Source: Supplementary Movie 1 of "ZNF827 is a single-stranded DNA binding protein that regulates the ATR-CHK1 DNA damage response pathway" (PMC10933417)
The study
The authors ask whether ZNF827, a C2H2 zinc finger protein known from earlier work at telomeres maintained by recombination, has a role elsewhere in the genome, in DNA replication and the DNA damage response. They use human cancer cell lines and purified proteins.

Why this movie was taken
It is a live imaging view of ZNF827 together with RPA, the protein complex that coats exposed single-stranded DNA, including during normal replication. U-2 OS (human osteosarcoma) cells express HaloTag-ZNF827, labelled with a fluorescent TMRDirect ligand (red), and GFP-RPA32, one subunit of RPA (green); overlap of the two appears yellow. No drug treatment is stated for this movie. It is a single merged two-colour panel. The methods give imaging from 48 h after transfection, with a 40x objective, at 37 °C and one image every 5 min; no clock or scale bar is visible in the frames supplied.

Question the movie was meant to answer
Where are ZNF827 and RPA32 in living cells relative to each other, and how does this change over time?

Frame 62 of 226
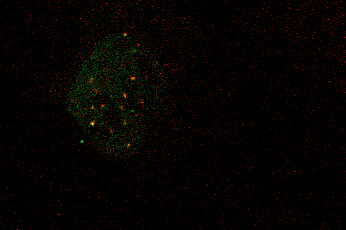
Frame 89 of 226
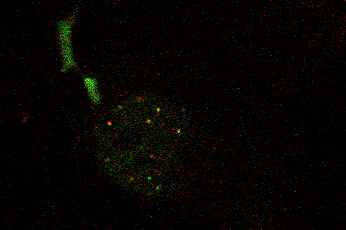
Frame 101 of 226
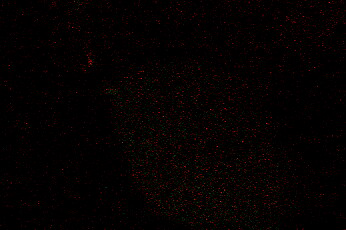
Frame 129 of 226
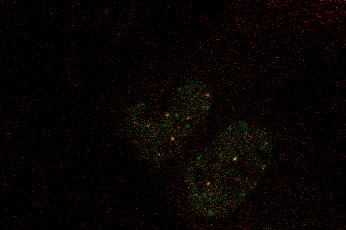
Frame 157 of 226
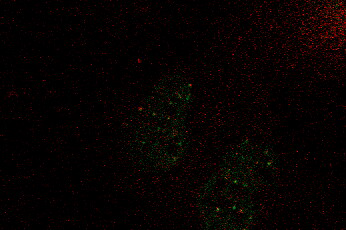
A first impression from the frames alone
ZNF827 foci reappear before RPA32 foci after division. Frames: both proteins are diffuse through mitosis. Once the two nuclei are visible, ZNF827-bearing foci are already present in both (frame 115), while RPA32 foci are scarce. By frames 128 to 129 the brightest foci hold both proteins. The counts in the notes are about a dozen ZNF827 foci within 10 minutes against three to seven RPA32 foci, similar about an hour later. Inference: ZNF827 may reload onto lasting sites, such as ALT telomeres or inherited lesions, without waiting for RPA. The main rival is that nuclear RPA32 is still being imported, so its foci fall below detection.

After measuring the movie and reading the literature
RPA spots build up slowly after cell division
In the one dividing cell filmed, spots of ZNF827 reached a steady number within about 10-15 minutes of the daughter nuclei becoming clear, while spots of its partner RPA were there from the start but kept increasing for about an hour; following sites from frame to frame showed no sign that ZNF827 arrives first and RPA follows.

RPA coats exposed single-stranded DNA, and ZNF827 binds the same DNA. One U-2 OS cell divides in this movie (1 of 1), and the first reader reported that ZNF827 spots return to the daughters before RPA spots.

The test that the strong claim needs came out against it. Linking spots between consecutive frames, ZNF827-only spots gained RPA 11 times and dual spots lost it 9 times; RPA-only spots gained ZNF827 11 times. RPA is already at five of six ZNF827 spots in the first clear frame, and at 38-70% of them in the next five. There is no visible order at single sites.

What remains is a difference in totals. Both proteins are diffuse in frames 101-109, and nuclei are clear at 113. ZNF827 spots number 6 to 12 in frames 113-116 and then stay at 7-13. RPA spots number 4-11 in frames 113-117 and reach 24-28 by 125-127, in both daughters. Early ZNF827 spots are real: 43% reappear in the next frame against 8% by chance, although a simple noise score could not show this.

Slow RPA import explains part of the rise. When late frames are dimmed to the early RPA level with matched noise, their absolute count falls from about 25 to 10-19, but 18-20 spots pass the relative threshold where 5-11 are seen in 113-118. Brightness-matched later frames agree. Edge sharpness and texture of the nuclei do not drift, which argues against a focus change, though only z-stacks would settle it. One comparison tempers the finding: relative to the nuclear pool, the early RPA count is close to that of the mother before division, so the rise is largely growth above the mother's level.

Movie 2 shows PCNA, with no re-formed daughters, so nothing can be repeated there.

I viewed all five main figures; none shows this experiment. The paper does report that ZNF827 recruitment persists when RPA32 is depleted. The nearest known result is PMC8219667, which I opened: RPA foci form as U-2 OS cells leave mitosis, mostly at telomeres. What is left as new is the flat ZNF827 count beside rising RPA, in one cell with overexpressed tags. Site identity, cause and any dependence of one protein on the other are untested. It is a modest lead.

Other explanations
(1) RPA import alone hides the foci: about 15% as whole cause, certainly a contributor. For: pool rises 7.2 to 13.5 over 112-117, and dimming cuts the late absolute count from about 25 to 10-19. Against: even dimmed, late frames hold about twice the early relative count; planted foci are recovered at 0.75-0.94 early and 0.72-0.94 late.

(2) Focal plane or nuclear spreading: about 12%. For: single plane, daughters grow and deform. Against: edge sharpness and texture do not trend. These are indirect; z-stacks would be needed.

(3) Early ZNF827 foci are red noise: about 5%. For: a check z-scores, noise-dominated top-10 contrast. Against: brightness-matched null and relinking 43% against 8%.

(4) ZNF827 loads first and RPA follows at the same sites (first reader's idea in its strong form): about 8%. For: median RPA at ZNF827 foci rises. Against: symmetric transitions 11 to 9, five of six ZNF827 foci RPA-positive at frame 113.

Remainder: other or mixed causes, including change in GFP-RPA32 expression. Codec coupling (background R-G correlation 0.43, mitotic cell 0.22) inflates co-occurrence somewhat.

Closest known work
Nearest: PMC8219667 (opened in passages). Endogenous RPA70 foci form as unchallenged U-2 OS cells exit mitosis; 60-65% of G1 RPA foci lie at telomeres. Same: RPA foci in newborn U-2 OS nuclei. Left as new: ZNF827 alongside RPA in one cell, with a flat ZNF827 count while RPA foci rise.
PMC13713988 (opened in passages): RPA-marked ALT telomeres and post-mitotic DNA synthesis in G1; no ZNF827 passage retrieved.
PMC10933417 (source, opened): ZNF827-RPA association; ZNF827 recruitment persists after RPA32 depletion, which partly anticipates independence from RPA.
Other searches gave no paper on ZNF827 after mitosis.

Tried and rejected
Own-noise z-scores: ring null as high as nuclear red count; replaced by summed mitotic-cell patches. ZNF827 top-10 contrast as focus control: noise-dominated; replaced by edge sharpness and texture. Frame 111 counts: mask covers the whole cell. Long tracks of single foci: not attempted, nuclei deform between 5 min frames; only consecutive-frame links within 5 px were used, and some are chance (6-16%). No repeated frames found. No bleed from large red debris into green.

